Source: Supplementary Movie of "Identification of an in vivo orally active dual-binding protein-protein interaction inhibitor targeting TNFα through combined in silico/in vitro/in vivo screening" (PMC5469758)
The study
The authors screened a large commercial compound collection by computer docking against a pocket of the cytokine TNFα, then tested selected compounds in binding assays, cultured cells and mice. Compound 1 is one of the molecules selected for testing.

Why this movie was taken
It accompanies the L929 cell line assay, in which cells are exposed to TNFα with or without compound. In the written plate protocol, TNFα (150 pg/ml), actinomycin D (4 µg/ml) and compound are pre-mixed for two hours, added to plated cells and left for 24 h; whether the movie used exactly these conditions is not stated. Images are greyscale transmitted light, with no fluorescent marker described. Four labelled panels: top left, no stimulation; top right, TNFα; bottom left, TNFα + 100 µM compound 1; bottom right, TNFα + 50 µM compound 1. There are 22 frames; no clock is printed and the frame interval is not given. Scale bar 50 µm.

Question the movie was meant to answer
How do the number, shape and state of L929 cells change over time in each of the four conditions, and do the conditions differ?

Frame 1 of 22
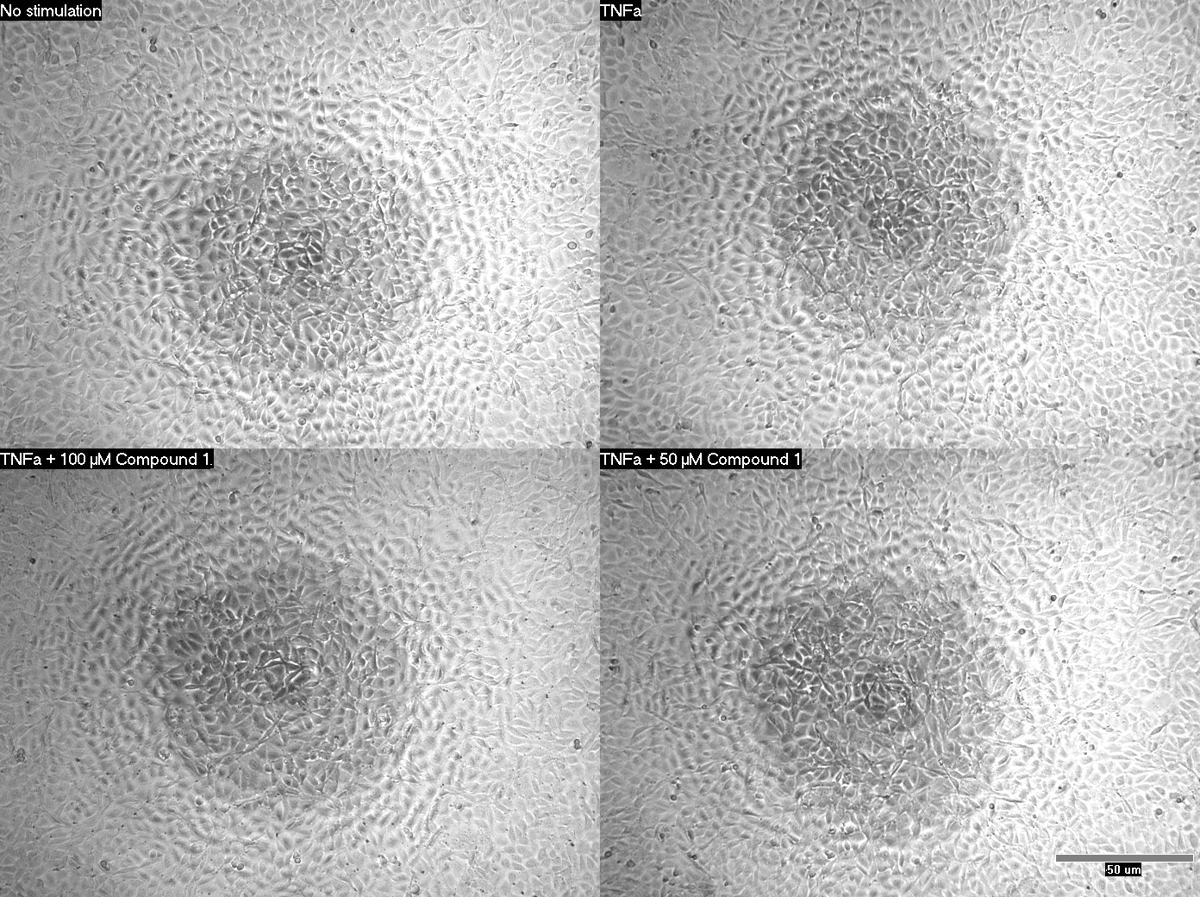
The cells are L929 mouse fibroblasts, a classic bioassay for TNFα because this cytokine can kill them. From other work, trimeric TNFα clusters TNFR1 at the cell surface, and the receptor complex drives two opposing outputs: NF-κB, which switches on survival genes such as c-FLIP, and a death arm through caspase-8 (apoptosis) or RIPK1, RIPK3 and MLKL (necroptosis, to which L929 cells are prone). Actinomycin D, if used here as in the plate protocol, blocks transcription, so the protective proteins cannot be replaced and death is favoured. Compound 1 was selected to bind TNFα itself. If it disables the cytokine before the receptor is engaged, treated cells should survive, perhaps better at 100 than at 50 µM.

At this point the fibroblasts look healthy in all four conditions. They form nearly confluent sheets of flat, attached cells, polygonal where packed and spindle-shaped elsewhere, with only scattered rounded cells that could be dividing, loosely attached or dying. No condition shows widespread shrinkage, blebbing or bare substrate, so any TNFα signalling already under way has not visibly changed cell shape. The dark central disc in each panel is probably uneven illumination, not a denser colony. The four populations therefore start closely matched.

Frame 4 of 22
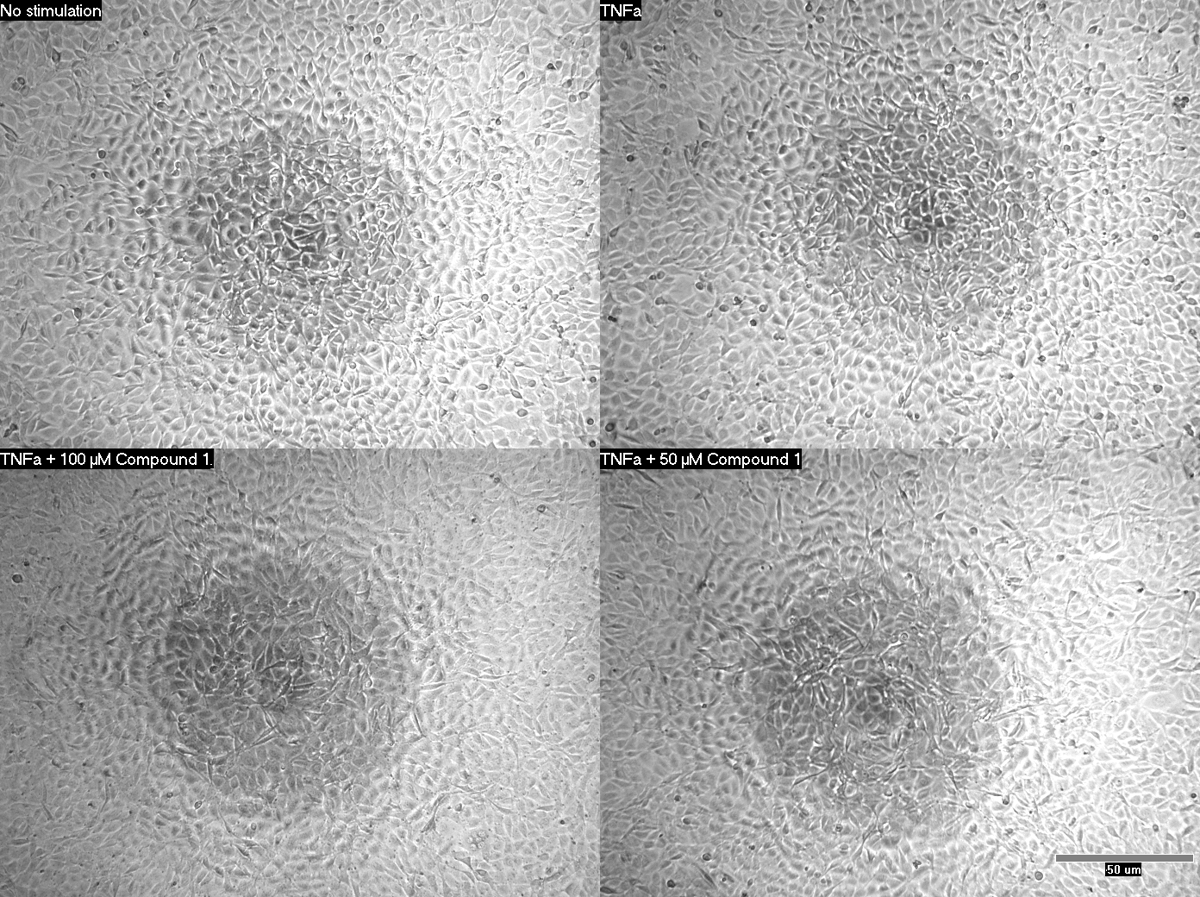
The TNFα-treated fibroblasts have not entered mass death: their sheet stays closed and most cells remain flat and attached. Small, dark, rounded cells do become more common among them from one frame to the next, and a few clump together. These could be the first cells in which the death arm has won, since caspase-8 or RIPK1/RIPK3 signalling takes time to dismantle a cell and sister cells differ in their stores of protective proteins. However, the unstimulated sheet also gains rounded cells, nearly as many, so division or loose attachment could explain many of them, and no TNFα effect can yet be separated.

With compound 1, the cells stay spread and show fewer new rounded cells at either dose. At 50 µM, some look more slender and spindle-shaped than at the start, probably through cytoskeletal remodelling or migration, but the cells at 100 µM have hardly changed in overall elongation. An effect absent at the higher dose is more likely local variation than a response to the compound or its solvent. In rounding, the two doses look alike.

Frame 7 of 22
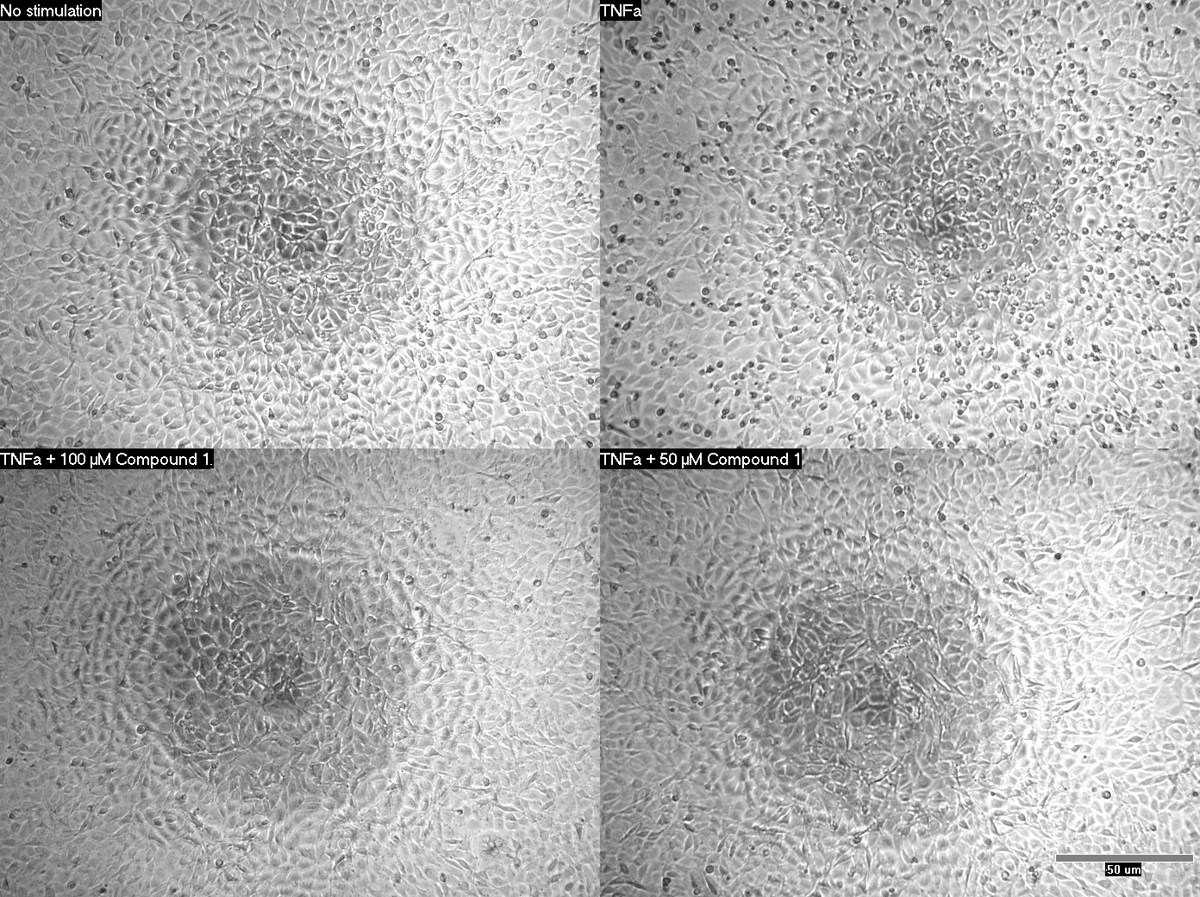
The TNFα-treated fibroblasts have entered a wave of probable cell death, and the cytokine's effect now stands apart from the background. Rounded, dark cells increase modestly at first, then multiply over the last two frames until they are scattered throughout the sheet, some in clusters. Flat neighbours persist between them, and no front spreads from one focus, so cells probably cross their death threshold individually as protective proteins such as c-FLIP run down. Their compact shape would fit caspases cutting adhesion and cytoskeletal proteins, but necroptosis cannot be excluded without a membrane-integrity or caspase marker.

Unstimulated cells gain far fewer rounded forms, so division or routine detachment cannot easily explain the TNFα surge. With compound 1, both sheets remain largely flat, with only a few more rounded cells and no clear dose difference. This fits neutralised TNFα, though a block further downstream, or simply a delay, would look the same so far.

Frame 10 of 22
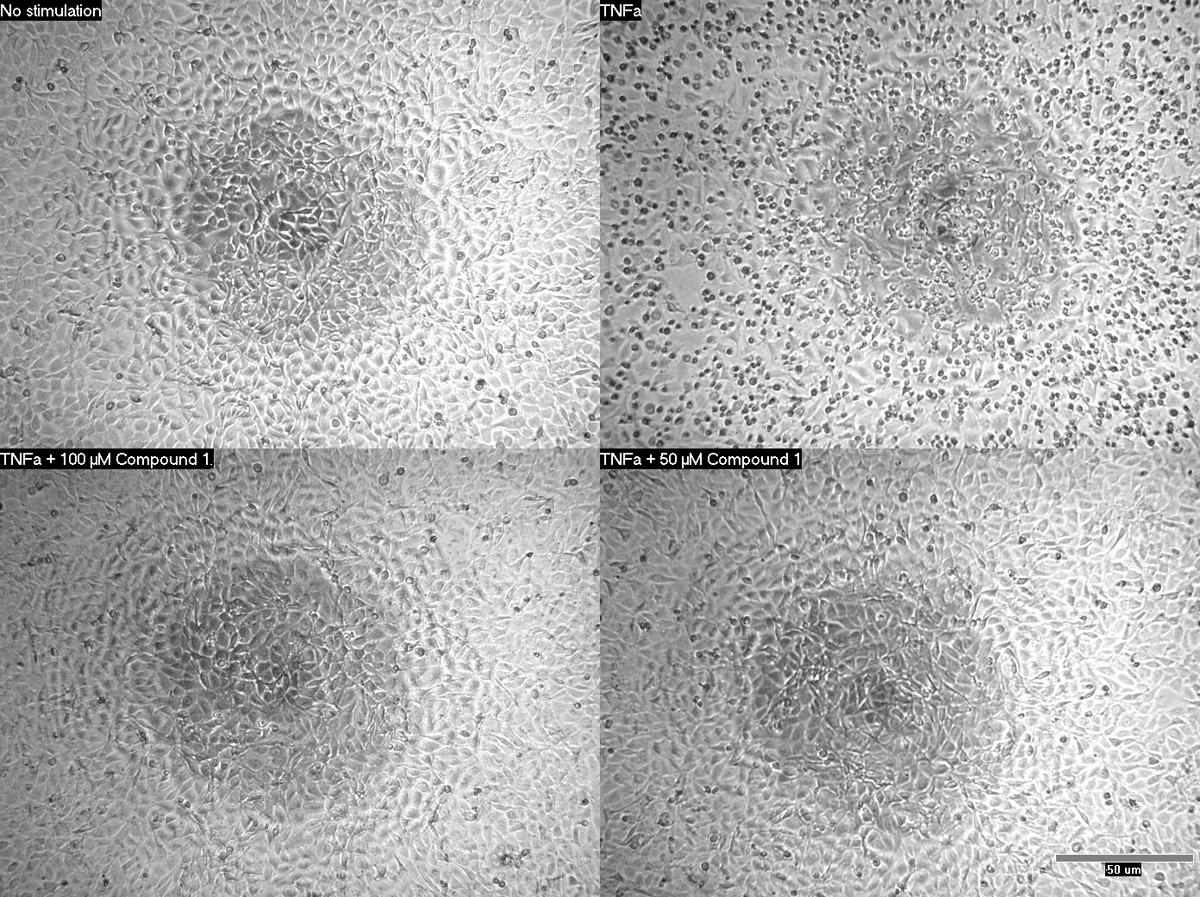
The TNFα-treated fibroblasts are now collapsing as a population. Rounded, compact cells increase at every step, nearly threefold since frame 7, and by frame 10 outnumber the flat ones over most of the sheet. Cells in the centre of the field are following but lag behind those around them, with more flat cells still between the rounded ones. Such a steep rise suggests that many cells had similar reserves of protective protein and ran low within a limited window, early deaths being the least protected tail. The sheet has lost its continuity: as cells round up and let go of their neighbours, gaps open, and the remaining flat cells look broad and thin, perhaps spreading into vacated space. The rounded bodies mostly persist rather than vanish, which fits shrinkage with delayed lysis, but apoptosis and necroptosis remain unresolved.

Unstimulated cells stay confluent. With compound 1, both sheets also stay closed, and neither holds more rounded cells than the unstimulated sheet or shows a convincing dose difference. Protection has therefore held through the steepest killing so far, making a brief delay less likely, although a longer delay or a downstream block remains possible.

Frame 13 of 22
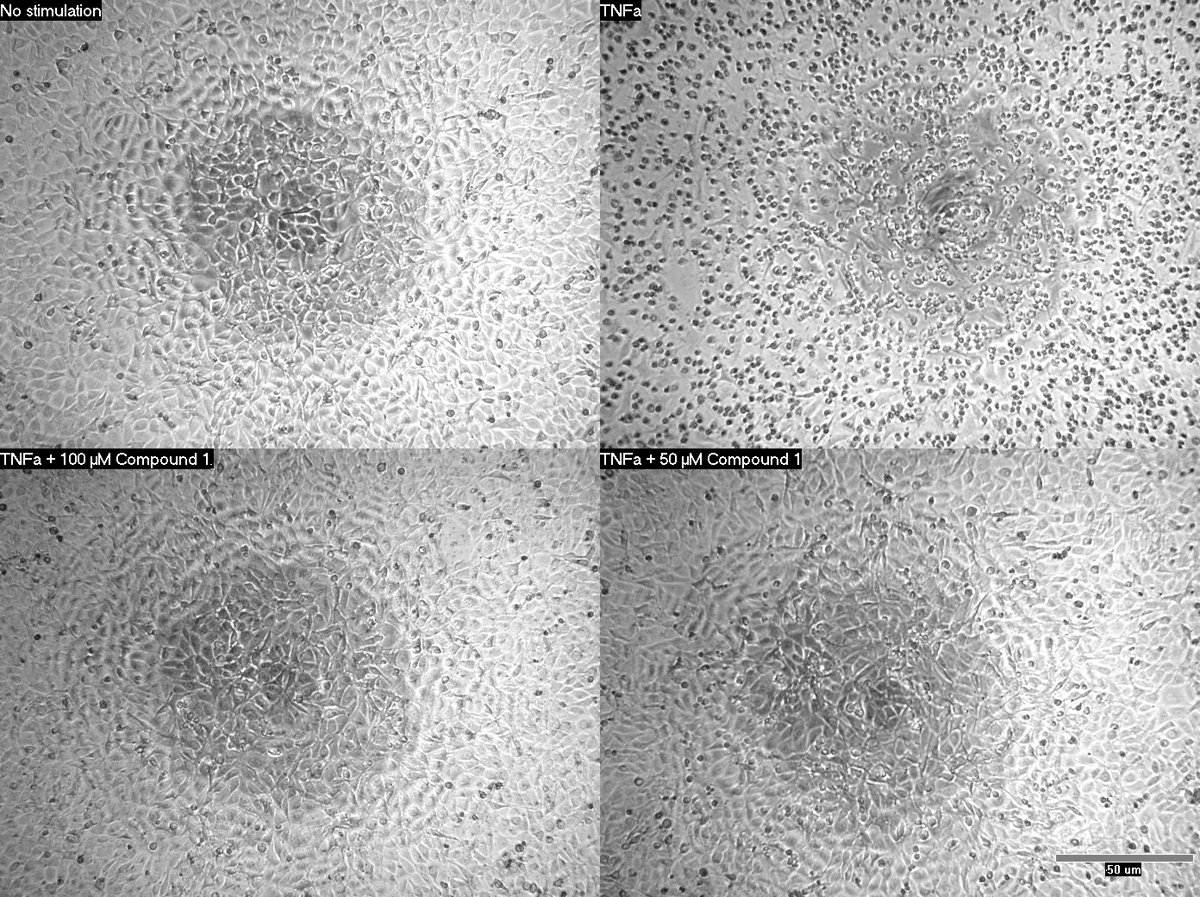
The TNFα-treated population is moving from its steepest killing into a slower phase, probably because few susceptible cells remain. Rounded cells increase more slowly from an already high level and now dominate nearly everywhere. They stay compact and mostly in place, so the dying cells are not quickly breaking up or floating away. The sheet is also falling still: away from the centre about half of the field no longer changes from one frame to the next, as expected once cells stop crawling, while the central cells are later to stop. Thin, flat cells persist between the rounded ones, some curving around the centre of the field. These may be better-protected cells that die later, or true survivors.

With compound 1, both sheets remain continuous, mostly spread and almost everywhere in motion. Rounded cells are slowly accumulating, with small clusters among the central cells at 50 µM, but so they are in the unstimulated sheet, and the three populations now hold about the same number. This rounding is therefore no evidence yet that TNFα signalling is escaping the block. Routine turnover, or slow actinomycin D toxicity if every well received the drug, would explain it equally well. Any hint of a dose difference is still too small to rely on.

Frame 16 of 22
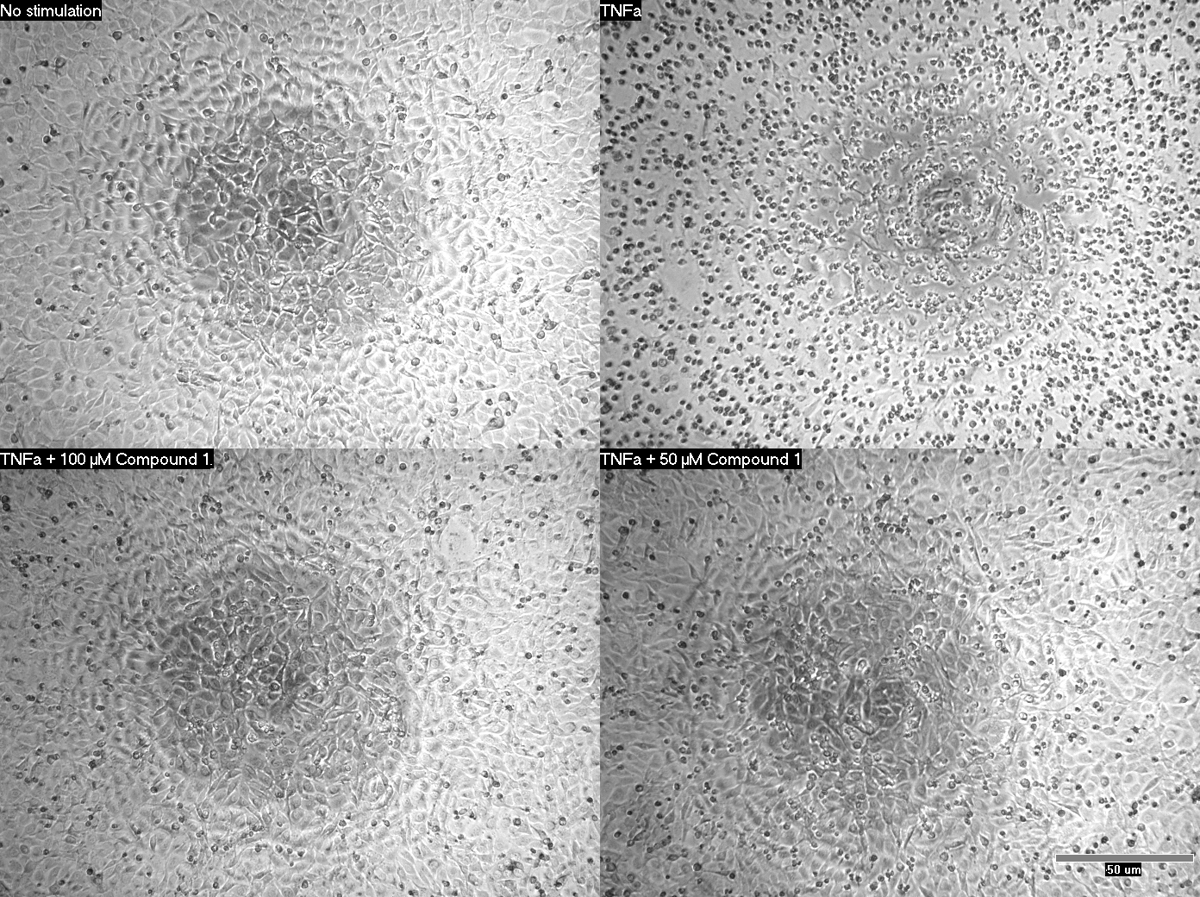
The compound-treated fibroblasts are now pulling away from the unstimulated background, so the block on TNFα killing looks incomplete. Dark, rounded cells build up at both doses, roughly doubling at 50 µM since frame 13 and rising by well over half at 100 µM, while the unstimulated sheet adds almost none. At 50 µM they are scattered among spread neighbours and gather in small groups in and around the central region. Both sheets still stay closed, and nothing like the abrupt surge seen with TNFα alone has begun.

More rounding at the lower dose is the first usable sign of a dose effect and argues against compound toxicity as the main cause, since that should be worse at 100 µM. Probably some TNFα remains active and pushes the least protected cells over their threshold. Slow actinomycin D toxicity, if the drug is present, could contribute, and one field per dose is limited evidence.

With TNFα alone, death has nearly plateaued: compact bodies persist in place, with a few thin, flat cells between them, and most of the sheet has stopped moving. Unstimulated cells remain confluent and keep shifting.

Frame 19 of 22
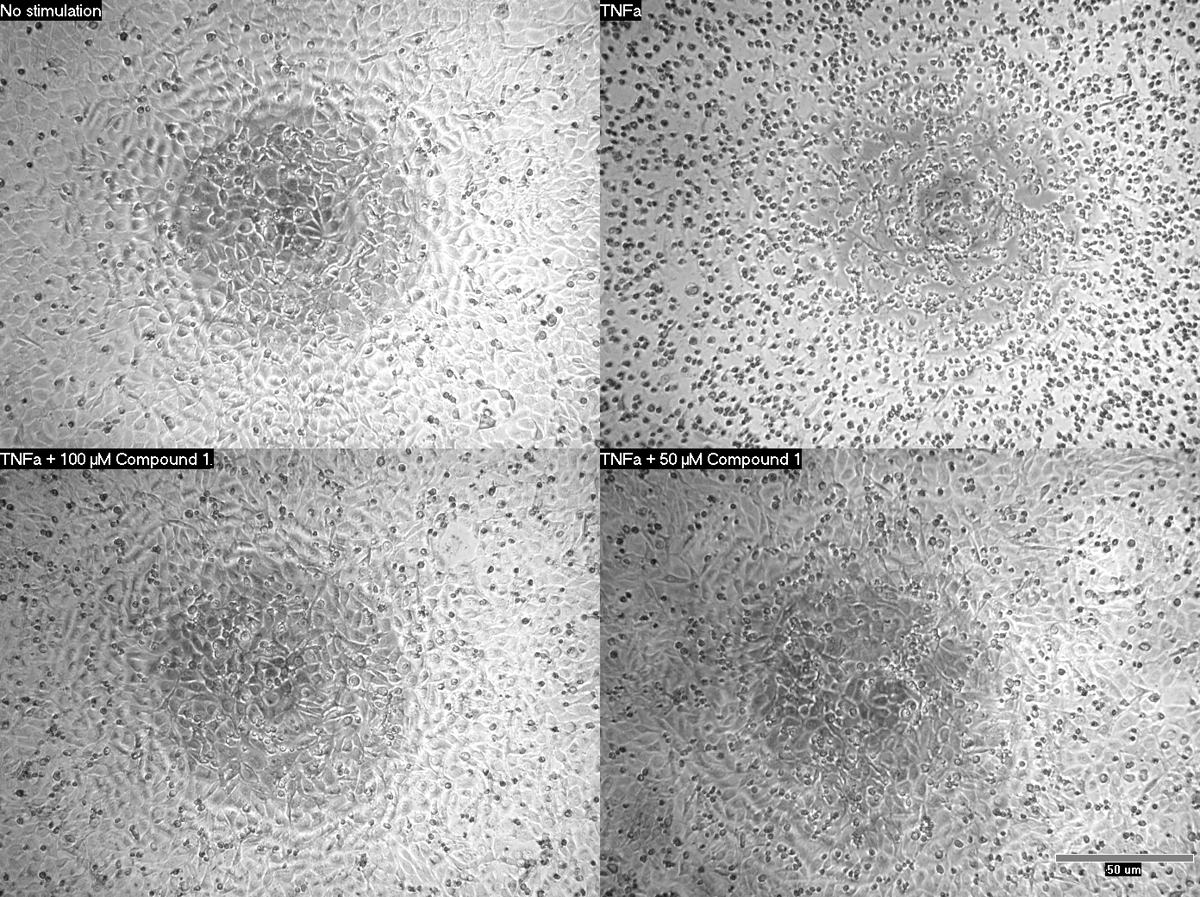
Compound-treated fibroblasts keep dying at a steady pace, so compound 1 appears to reduce and slow TNFα killing rather than abolish it. At 50 µM, dark, rounded cells increase and appear across the sheet, many in pairs and small groups, including around the central cells. Some pairs may be sister cells that inherited similar levels of death and survival proteins, since under the related ligand TRAIL newly born sisters die at similar times [PMC4461398], though lineage is not traced here. Rounding rises at 100 µM by a similar amount, but the total there stays lower and more cells remain spread, so the modest dose difference persists.

A gradual rise fits a reduced dose of active TNFα: with fewer receptors engaged, cells would reach their death threshold later and over a wider span of times. Shared drug toxicity could still add to it, as no panel is labelled compound or actinomycin D alone and rounded cells are slowly increasing without stimulation too. Spread, moving neighbours keep both sheets largely continuous.

With TNFα alone, the population has come almost to a standstill: nearly all of the field, including most thin, flat cells, looks the same from one frame to the next. Flat shape is therefore no longer good evidence of survival there. Unstimulated cells stay confluent.

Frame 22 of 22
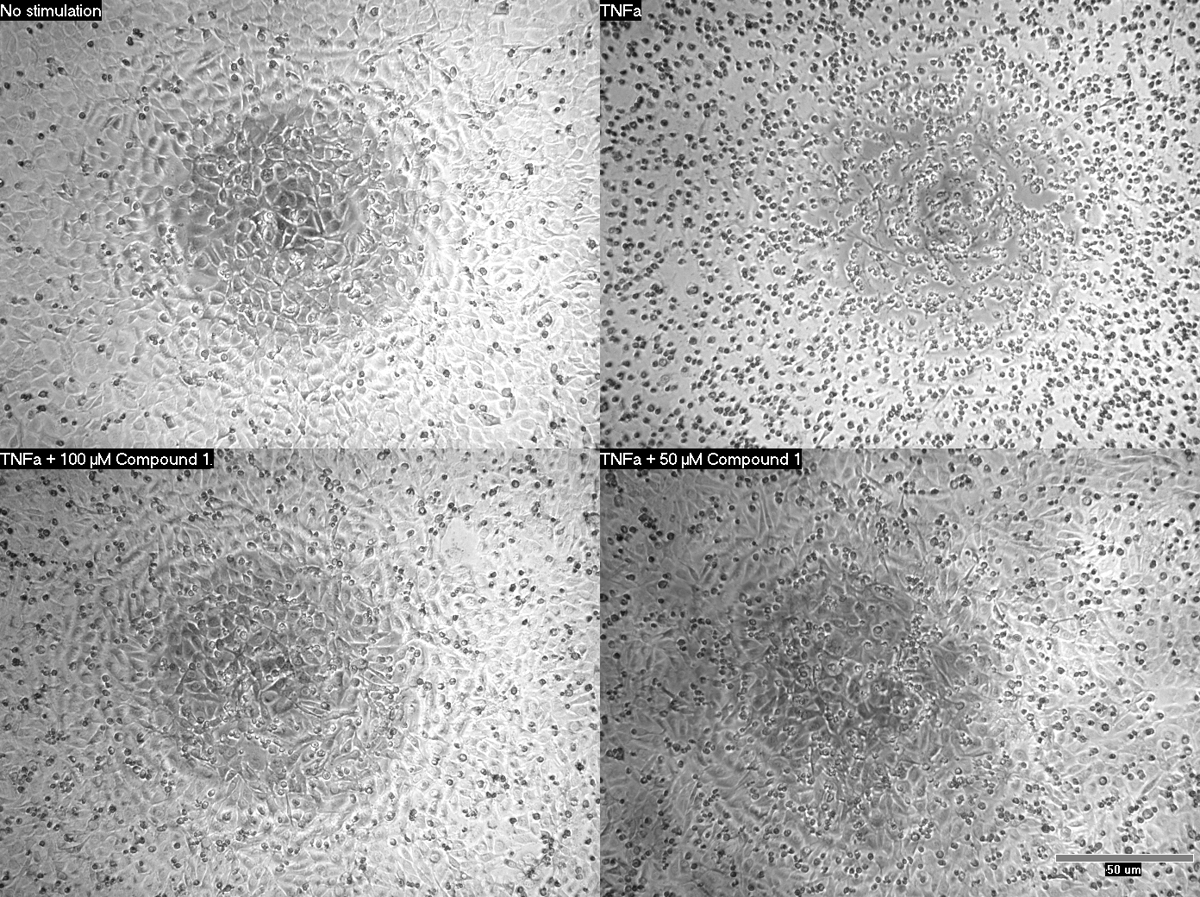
The compound-treated fibroblasts keep dying one by one as the movie ends, but most probably remain alive. Rounded, dark cells still increase at both doses, by similar amounts, singly and in small groups, among the central cells and around them; the rise stays gradual, with no TNFα-like surge. Elongated, spread cells persist between the rounded ones, perhaps stretching as neighbours let go, and they still shift and change shape from frame to frame. The 100 µM sheet holds fewer rounded cells and stays somewhat more intact.

With TNFα alone, the compact bodies and few thin, flat cells barely change and almost the whole sheet is motionless, so killing has run its course. Unstimulated cells stay confluent and mobile but also keep gaining rounded cells, which sets the background for the other panels.

The final order of damage is TNFα alone, then 50 µM, 100 µM and unstimulated, with dark, rounded cells at about 6, 2.2, 1.7 and 1 times the unstimulated density. This fits partial, dose-related neutralisation of TNFα, leaving some receptor signalling to tip the least protected cells. Shape alone cannot prove that the compound acts on TNFα rather than downstream, identify the death pathway, or show whether survivors would last.

